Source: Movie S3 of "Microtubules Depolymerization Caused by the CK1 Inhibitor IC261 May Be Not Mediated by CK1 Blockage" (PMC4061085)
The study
The authors examine what IC261, a small molecule used as an inhibitor of the kinases CK1δ/ε, does to microtubules, internal membranes and the cell cycle in cultured mammalian cells.

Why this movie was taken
It follows single CV-1 cells (monkey kidney) stably expressing EYFP-tubulin, which labels microtubules and free tubulin. Display appears inverted (dark = more fluorescence). Live fluorescence microscopy in a flow-through chamber; drug or solvent is added at 0 min and stays on. Six panels, different cells. Top: IC261 1 µM, 3.2 µM, 3.2 µM. Bottom: nocodazole (known microtubule-destabilizing agent) 0.1 µM, 0.4 µM, and DMSO 1:800 (0.125%, solvent control). Cells were chosen around prophase or prometaphase; the top right panel is probably the case where treatment began before mitosis (inferred). Each panel has its own clock: top left runs −30 to 30 min, top right −12.5 to 47.5 min, the others from −27 to −23 min up to 30 min. Images every 30 s. No scale bar.

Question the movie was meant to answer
Does the tubulin signal in dividing cells change after each treatment, how soon, and does it depend on drug and dose?

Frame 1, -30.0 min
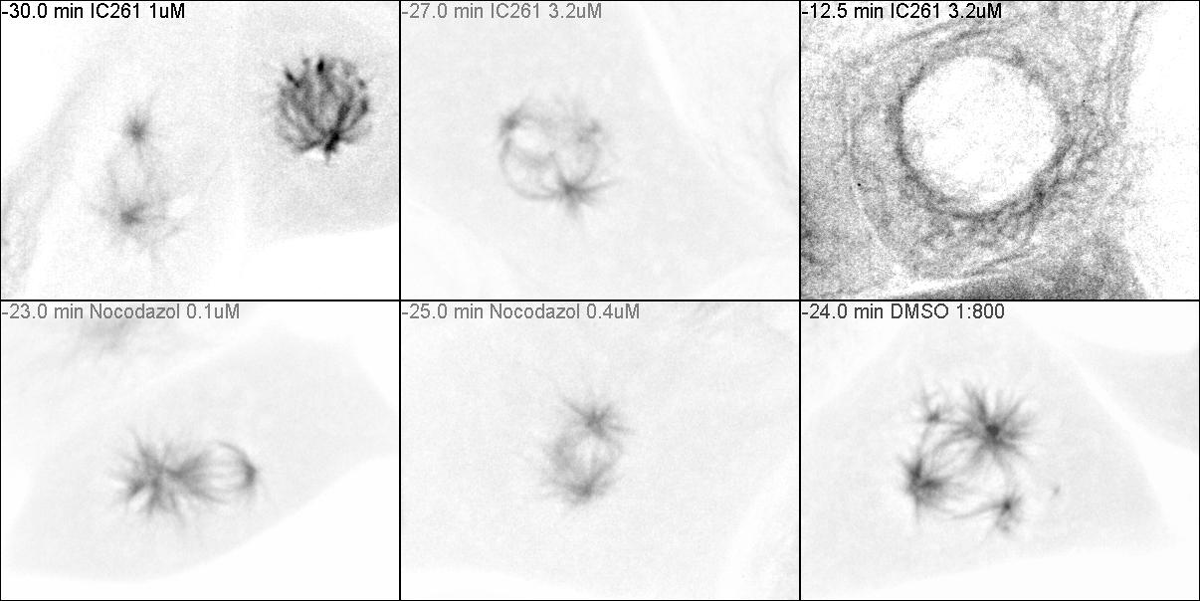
Each mitotic cell is building a spindle from a pool of αβ-tubulin dimers that constantly exchange with its microtubules. EYFP-tubulin reports both: polymer as fibres and asters, free dimer as cytoplasmic haze. Spindle poles nucleate microtubules whose plus ends grow and shrink, in other cells turning over within tens of seconds to minutes, with kinetochore-bound fibres more stable. That turnover lets the spindle find chromosomes, and makes it quickly sensitive to anything blocking tubulin assembly. The experiment asks whether IC261 acts this way, as nocodazole does, or leaves microtubules intact as a pure kinase inhibitor might.

No panel has received drug yet, so this is the baseline. Six cells are in mitosis. Five of them show radiating asters joined by arched fibres around a clearer area, probably where chromosomes lie. Some are already abnormal: the first 3.2 µM IC261 cell has three foci and the DMSO cell about four, so extra poles cannot be blamed on treatment. The sixth, a neighbour in the 1 µM panel, holds a denser array of thick bundles, perhaps a more advanced or tilted spindle. The second 3.2 µM cell has not begun spindle assembly: its nucleus excludes tubulin, implying an intact envelope, and a microtubule meshwork surrounds it, with no distinct asters.

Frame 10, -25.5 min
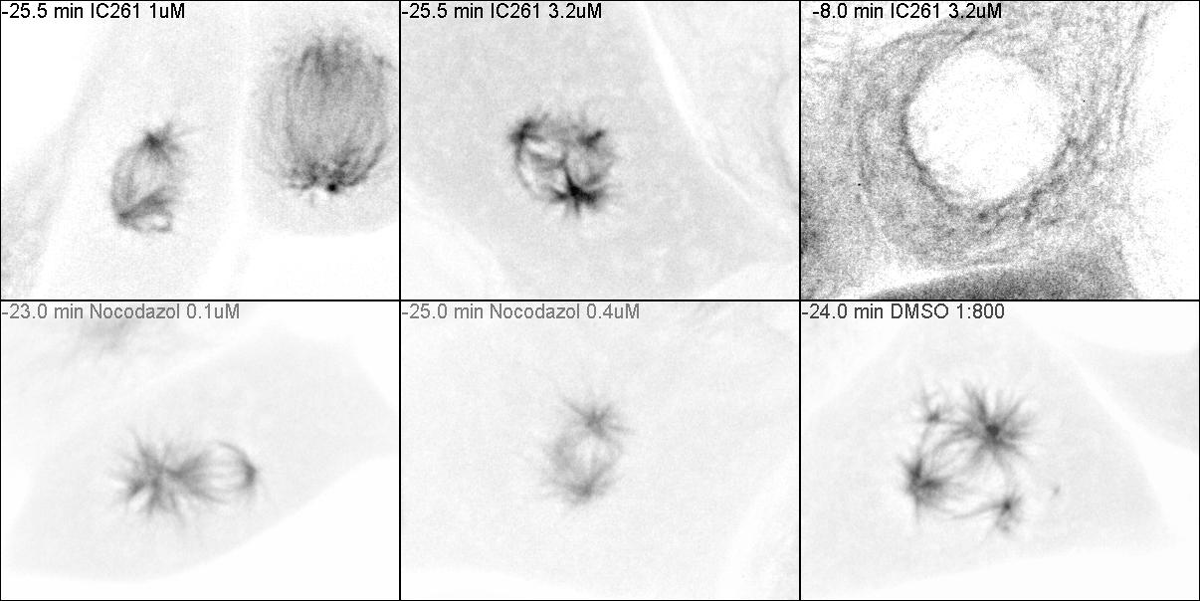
The neighbour in the 1 µM panel goes through anaphase before any drug arrives, so the earlier "more advanced" reading was right. From about −28.5 to −27 min its thick bundles, probably kinetochore fibres, clear from the middle and persist as short stubs at the poles. Meanwhile the spindle lengthens markedly, spanned by finer fibres. This fits sister separation: kinetochore fibres depolymerise as chromosomes move poleward, while overlapping interpolar microtubules slide the poles apart. Chromosomes are unlabelled, so their movement is inferred.

The main 1 µM cell is still assembling its spindle: fibres between its two asters become denser, and some curl near one pole. Once running at −27 min, the first 3.2 µM cell keeps its three foci while bundles rearrange between them, typical of prometaphase turnover. Its apparent strengthening coincides with the panel leaving a faded hold, so it is not polymer gain. The second 3.2 µM nucleus still excludes tubulin. The nocodazole and DMSO panels are held stills, and say nothing about stability yet.

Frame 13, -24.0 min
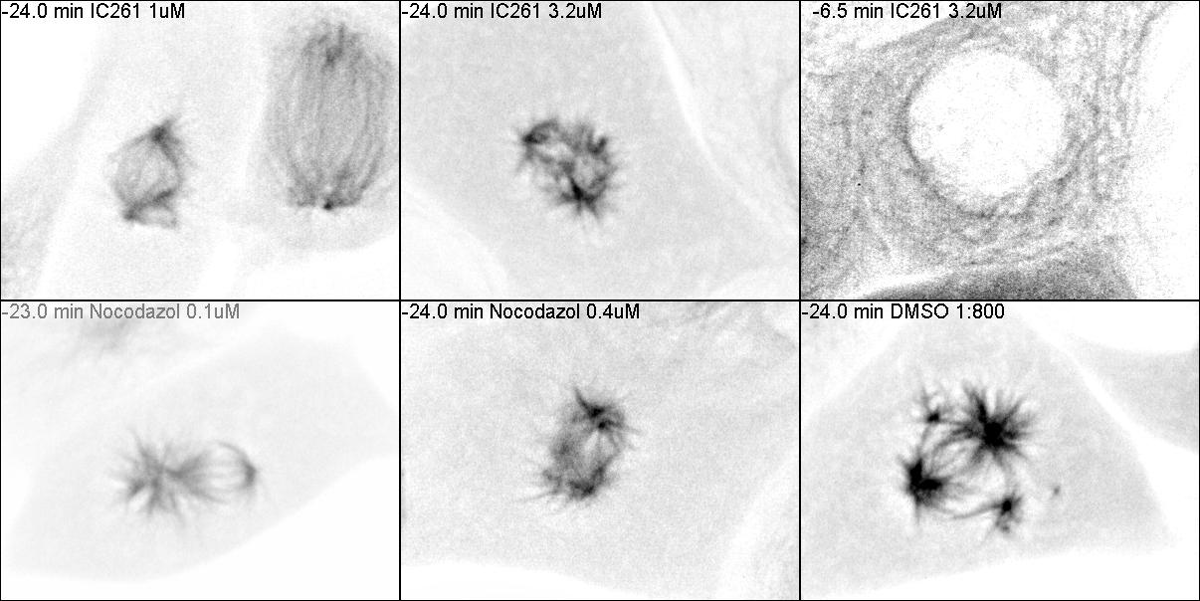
The anaphase neighbour in the 1 µM panel is still pushing its poles apart, and the spindle is longer than 1.5 min ago. The thick stubs at the lower pole have shrunk to a small focus with short remnants, while long, fine fibres still span the cell. This fits nearly finished kinetochore-fibre shortening alongside continued interpolar sliding, probably with plus-end growth keeping the overlap. Rounded blebs first bulge from the cell margin beyond that pole at about −25 min, so the cortex is already under pressure before any furrow is clear.

The prometaphase cells are remodelling without drug. In the first 3.2 µM cell, bundles fill the clear centre and the right-hand focus loses definition; poles may be clustering, or the spindle may be tilting. The 0.4 µM nocodazole cell, running since −25 min, starts with two sharp asters; its lower one then splays into several short bundles, so loose pole focusing here cannot later be credited to nocodazole. The main 1 µM spindle stays bipolar, and the second 3.2 µM nucleus still excludes tubulin.

The DMSO asters keep their arrangement; their abrupt darkening is the hold ending, not polymer gain.

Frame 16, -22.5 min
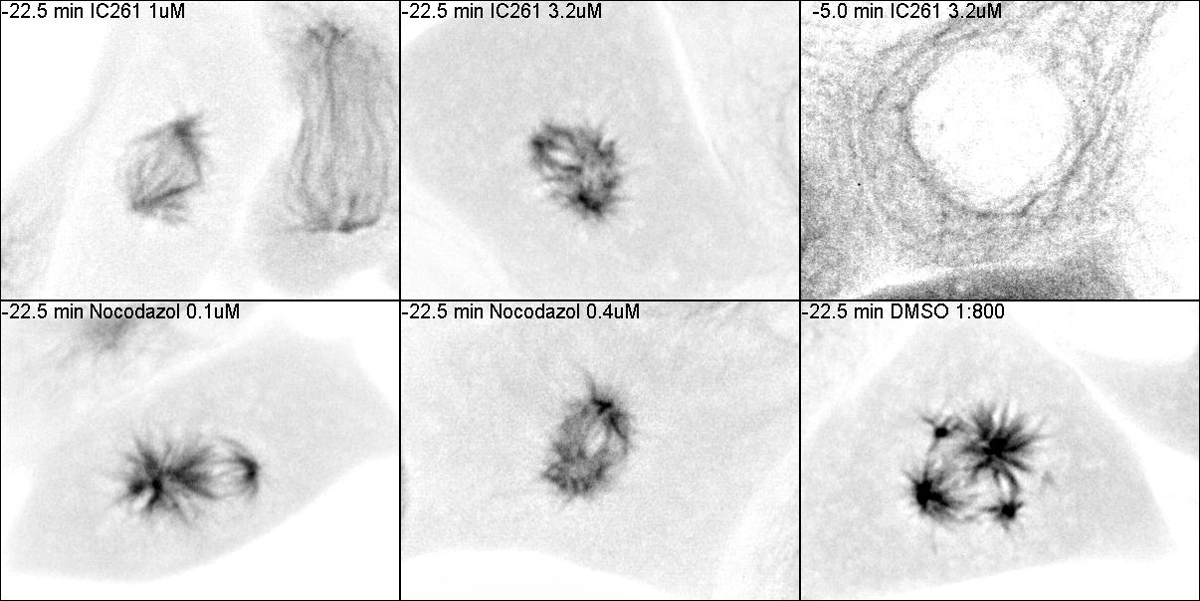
The anaphase neighbour in the 1 µM panel is moving into cytokinesis, still without drug. Its spindle draws in at the middle and the cell margin beside it appears to indent, consistent with an actomyosin furrow gathering the interpolar microtubules into fewer, longer bundles. Fibres spread sideways from the lower pole, probably growing astral microtubules. Beyond that pole the margin keeps blebbing, with prominent rounded blebs at about −23 min, which then merge into a broader, smoother outline. Polar blebs in other dividing cells relieve cortical pressure as the equator contracts, probably the case here too.

The prometaphase cells keep remodelling. In the first 3.2 µM cell the third focus stays indistinct, and in the DMSO cell the largest aster moves closer to the lower right one; motor-driven pole clustering could explain both, though tilting remains possible.

The 0.1 µM nocodazole cell, live since −23 min, has a lopsided spindle: a broad, multifocal aster facing one compact pole. Its darkening is the hold ending. The second 3.2 µM nucleus still excludes tubulin.

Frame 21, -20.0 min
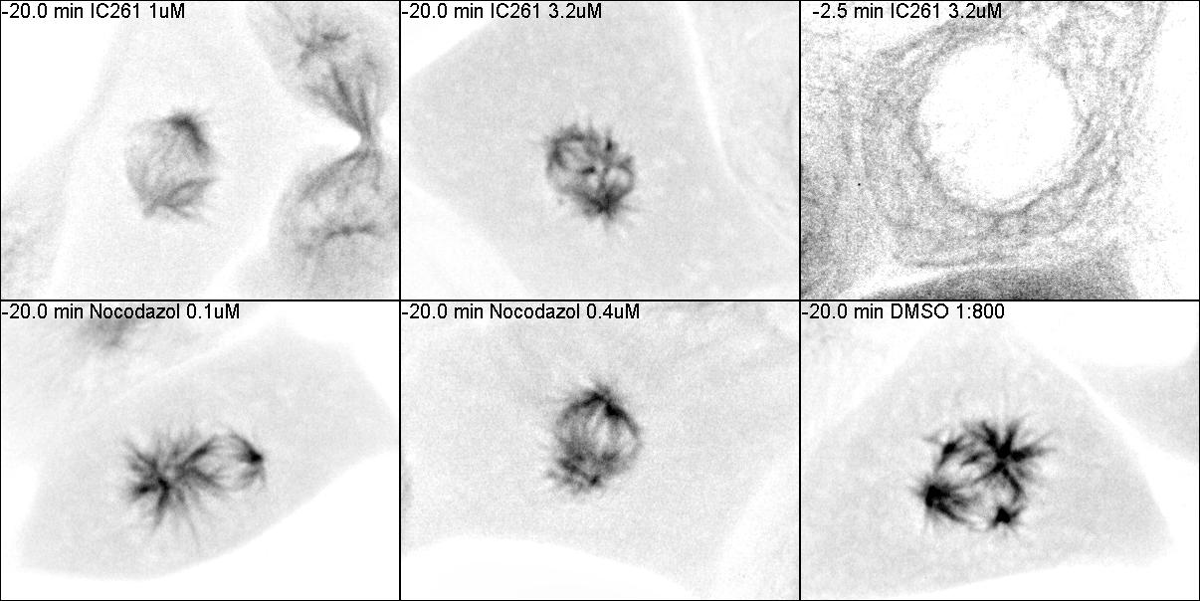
The neighbour in the 1 µM panel is cleaving in two, still without drug. Its furrow is shallow at −22 min, then cuts in steeply and by −20 min leaves only a narrow waist. A contractile actomyosin ring is probably gathering the interpolar microtubules, which converge from a broad array into a tight bundle through that waist, a likely midbody precursor. On either side they fan into the daughters, while fibres spread from both poles, consistent with astral regrowth. This cell shows that untreated cells here can complete anaphase and furrow within about 10 min.

The prometaphase cells keep turning over polymer without progressing to anaphase. The DMSO cell still has about four foci, but thicker bundles now link the small upper aster to its neighbours, consistent with crosslinking and perhaps clustering. The first 3.2 µM and 0.4 µM nocodazole spindles become rounder, with bundles arching around clearer interiors. The 0.1 µM spindle stays lopsided.

The second 3.2 µM nucleus still excludes tubulin, 2.5 min before its drug, but the mesh around it has already paled: since the start its perinuclear signal is down by about two fifths and its fibre contrast by about a fifth. Early prophase disassembly, bleaching or a focus shift could each contribute, so later thinning cannot all be credited to IC261.

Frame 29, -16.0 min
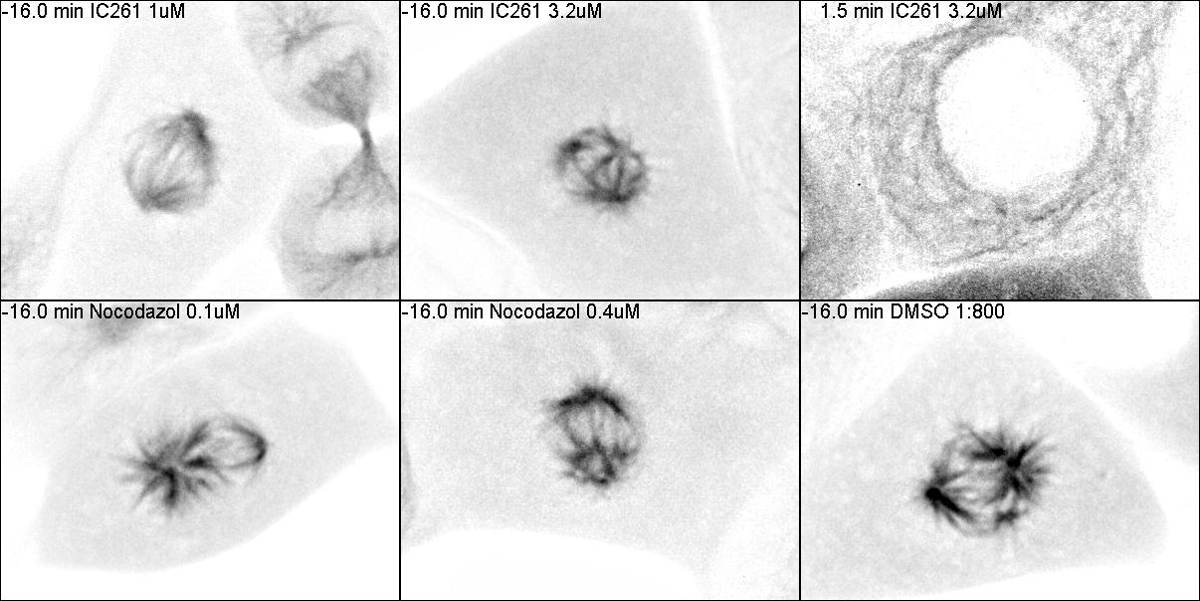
The second 3.2 µM cell is the first to receive IC261, and its interphase-like microtubule array survives the first 1.5 min. A mesh of fibres and curved bundles still surrounds the nucleus, and the fibres stand out slightly more at 0.5–1.5 min than at −0.5 min, probably through a small focus shift. No depolymerisation is visible yet; the drug may still be entering, or this array may turn over more slowly than a spindle. A small focus beside the nuclear margin carries a few short fibres, probably a centrosome. The nucleus still excludes tubulin.

The untreated DMSO cell is clustering its extra poles: the small upper aster elongates toward the left pole and joins it by about −17 min. Only the lower focus, now weaker, remains beside two dominant poles. Minus-end motors such as dynein or HSET probably drive this, which favours clustering over tilting.

The cleaving neighbour narrows its waist to a thin microtubule-filled bridge, probably a maturing midbody. In the 0.1 µM nocodazole cell, still before drug, the compact pole loosens into an arch.

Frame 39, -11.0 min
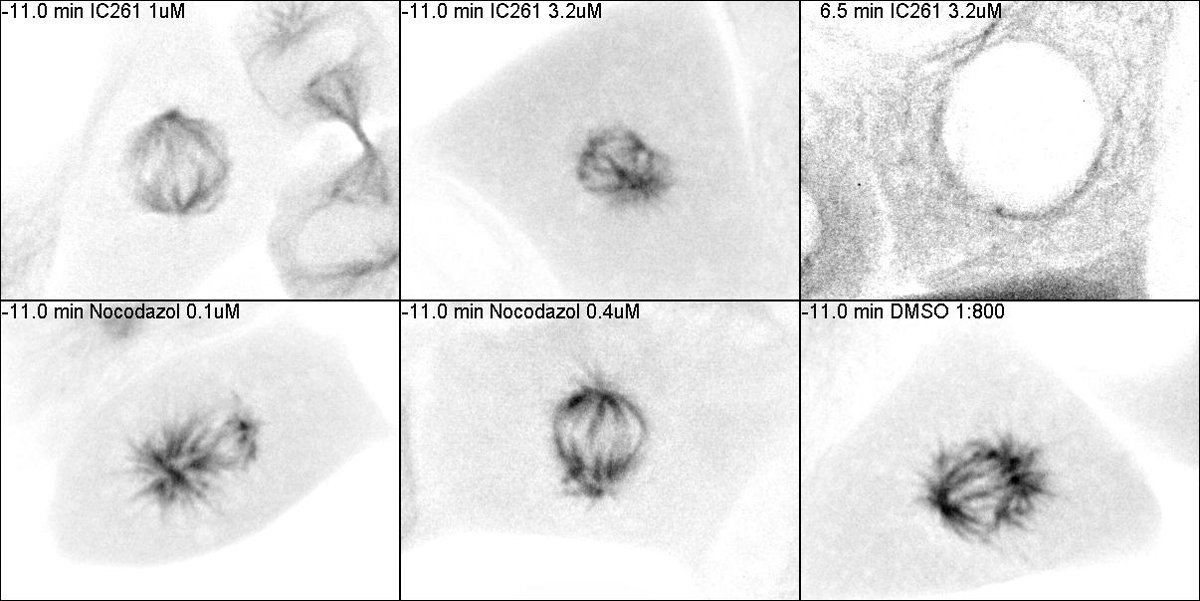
The second 3.2 µM IC261 cell is now losing its microtubule array. Its curved bundles persist to about 4.5 min, then fade within about 2 min into grainy haze, leaving sparse fibres in the periphery and a tubulin-rich arc along part of the nuclear rim. The short fibres on the probable centrosome, visible until about 3 min, also go, leaving a compact dot by about 6 min. Polymer shrinking into free dimers would look like this, with the arc perhaps being more stable microtubules. The nuclear edge stays sharp, so defocus is a weaker explanation. Prophase cells also dismantle their interphase array, which in other cells may help fuel growth of centrosomal microtubules (PMC5778756); here the centrosomal fibres shrink instead. The nucleus still excludes tubulin, so its envelope is probably intact.

The cells not yet treated gain order instead. The 1 µM and 0.4 µM nocodazole spindles mature into symmetric bipolar barrels, the latter after its upper pole focuses sharply around −15 min. The DMSO cell's lower focus is no longer distinct, consistent with continued clustering. The 0.1 µM spindle stays lopsided, its smaller pole contracting, and the first 3.2 µM spindle keeps its rounded form and size.

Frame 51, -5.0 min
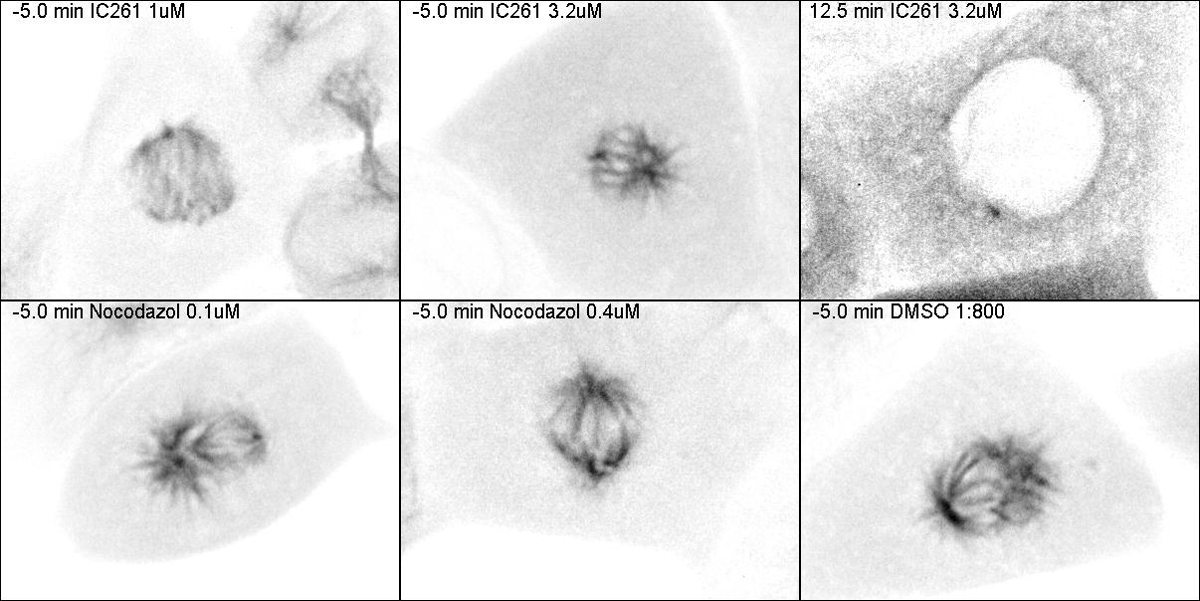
The second 3.2 µM IC261 cell has now lost nearly all resolvable microtubules. Its last cytoplasmic fibres dissolve into uniform grain, mostly by about 8 min, and the perinuclear arc fades by 12.5 min, so those microtubules were only slower to go, not resistant. The compact focus on the nuclear rim persists throughout, probably a centrosome whose stable centrioles, or short nucleated stubs, outlast free microtubules. The nucleus still excludes tubulin, but a faint line inside one margin appears by 9.5 min, perhaps a fold in the envelope. Prophase disassembly could contribute: a solvent-treated prophase cell elsewhere in this study also thins its array, but its two centrosomes grow asters before the nucleus opens. A focus with no growing aster therefore favours blocked assembly here.

The cells awaiting treatment keep remodelling without anaphase. The main 1 µM spindle loses its sharp poles and becomes a broad barrel of near-parallel fibres, perhaps by tilting; the 0.4 µM nocodazole spindle frays at its upper pole. Neither change is a drug effect. The neighbour's daughters remain joined by a microtubule bridge.

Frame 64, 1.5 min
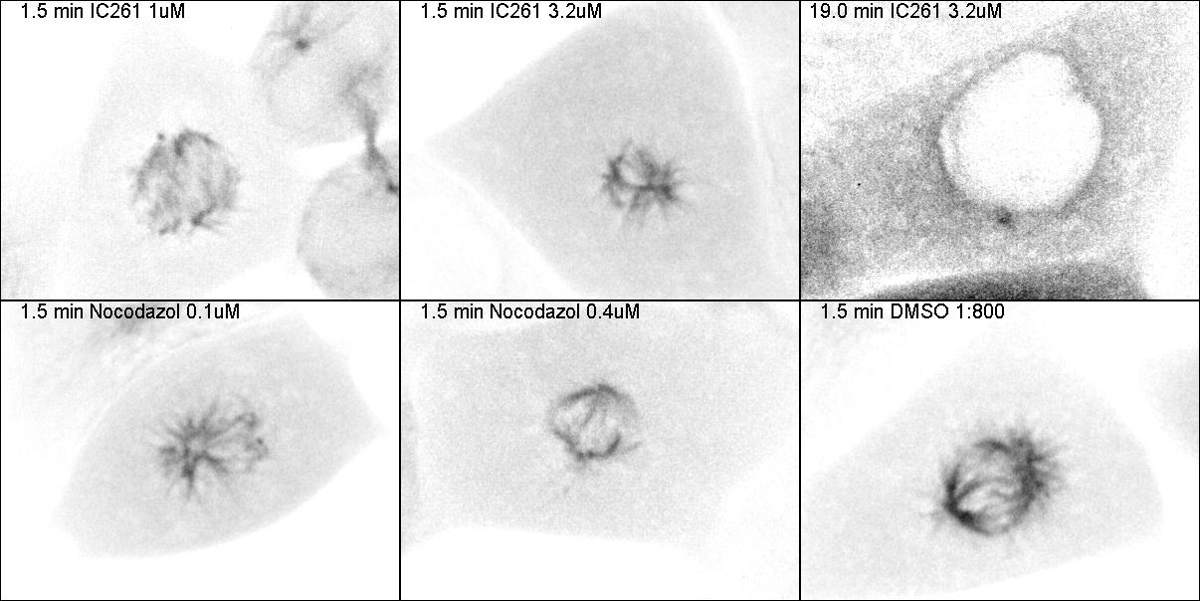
Nocodazole reaches the spindles and acts within about a minute, as expected if it binds free tubulin and stops shrinking microtubules from being replaced. The 0.4 µM spindle is still a full barrel with focused poles at 0.5 min. By 1.5 min its signal above the cytoplasm is about 40% lower, its astral fibres are nearly gone and its poles have drawn together. The surviving arched bundles are probably kinetochore fibres, which turn over more slowly. At 0.1 µM the spindle pales by about a third and its arches fragment.

The first 3.2 µM IC261 spindle loses a similar share between 0.5 and 1.5 min, leaving a few thick bundles. It had held almost the same size for the previous 14 min, so the timing points to the drug. In these three cells the cytoplasmic haze rises as the spindle pales, as release of dimers would predict. The 1 µM spindle looks ragged and about a fifth weaker, still within its pre-drug range, and a centrosomal aster in the neighbour's upper daughter still has long fibres. The DMSO spindle stays dense, arguing against solvent or flow.

In the second 3.2 µM cell, the centrosome-like focus persists and the nucleus becomes notched on the opposite side from about 13 min; a second small focus shows briefly in the notch at 13.5 min. The nucleus still excludes tubulin, so the notch is not envelope breakdown.

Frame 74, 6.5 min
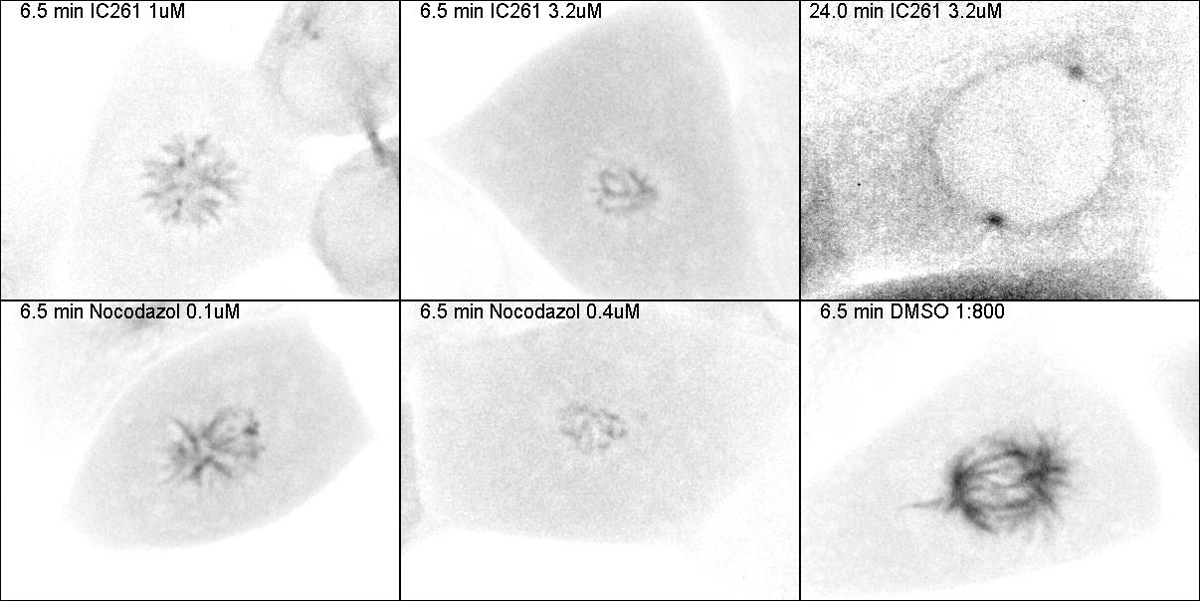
The second 3.2 µM IC261 cell begins nuclear envelope breakdown almost without microtubules. Its nucleus excludes tubulin through 23.0 min, lets in a trace at 23.5 min and holds a diffuse haze still well paler than the cytoplasm at 24.0 min, as expected once free dimers can cross an opening envelope. Mitotic entry therefore continues, probably through Cdk1-driven disassembly of pores and lamina. The second focus, at the notch opposite the first, returns at about 20.5 min and stays distinct near nuclear opening. These are probably separated centrosomes, so the notch was likely a centrosomal pocket, and this was a prophase cell. Neither grows an aster.

In the first 3.2 µM cell, the spindle shrinks to a faint ring of bundles with about a tenth of its 0.5 min signal while cytoplasmic haze rises, strengthening the case for depolymerisation into dimers. At 1 µM, the barrel breaks up by 2.5 min into short bundles that persist as a rosette with about half the signal. The neighbour's upper daughter loses its long-fibred centrosomal aster by about 4 min, leaving specks, so a freshly divided cell's cytoplasmic microtubules are sensitive too.

Nocodazole is similarly dose-dependent: 0.4 µM arches fragment from about 4 min to about a tenth of their signal, whereas 0.1 µM keeps about two fifths. The DMSO spindle stays dense and extends an astral bundle.

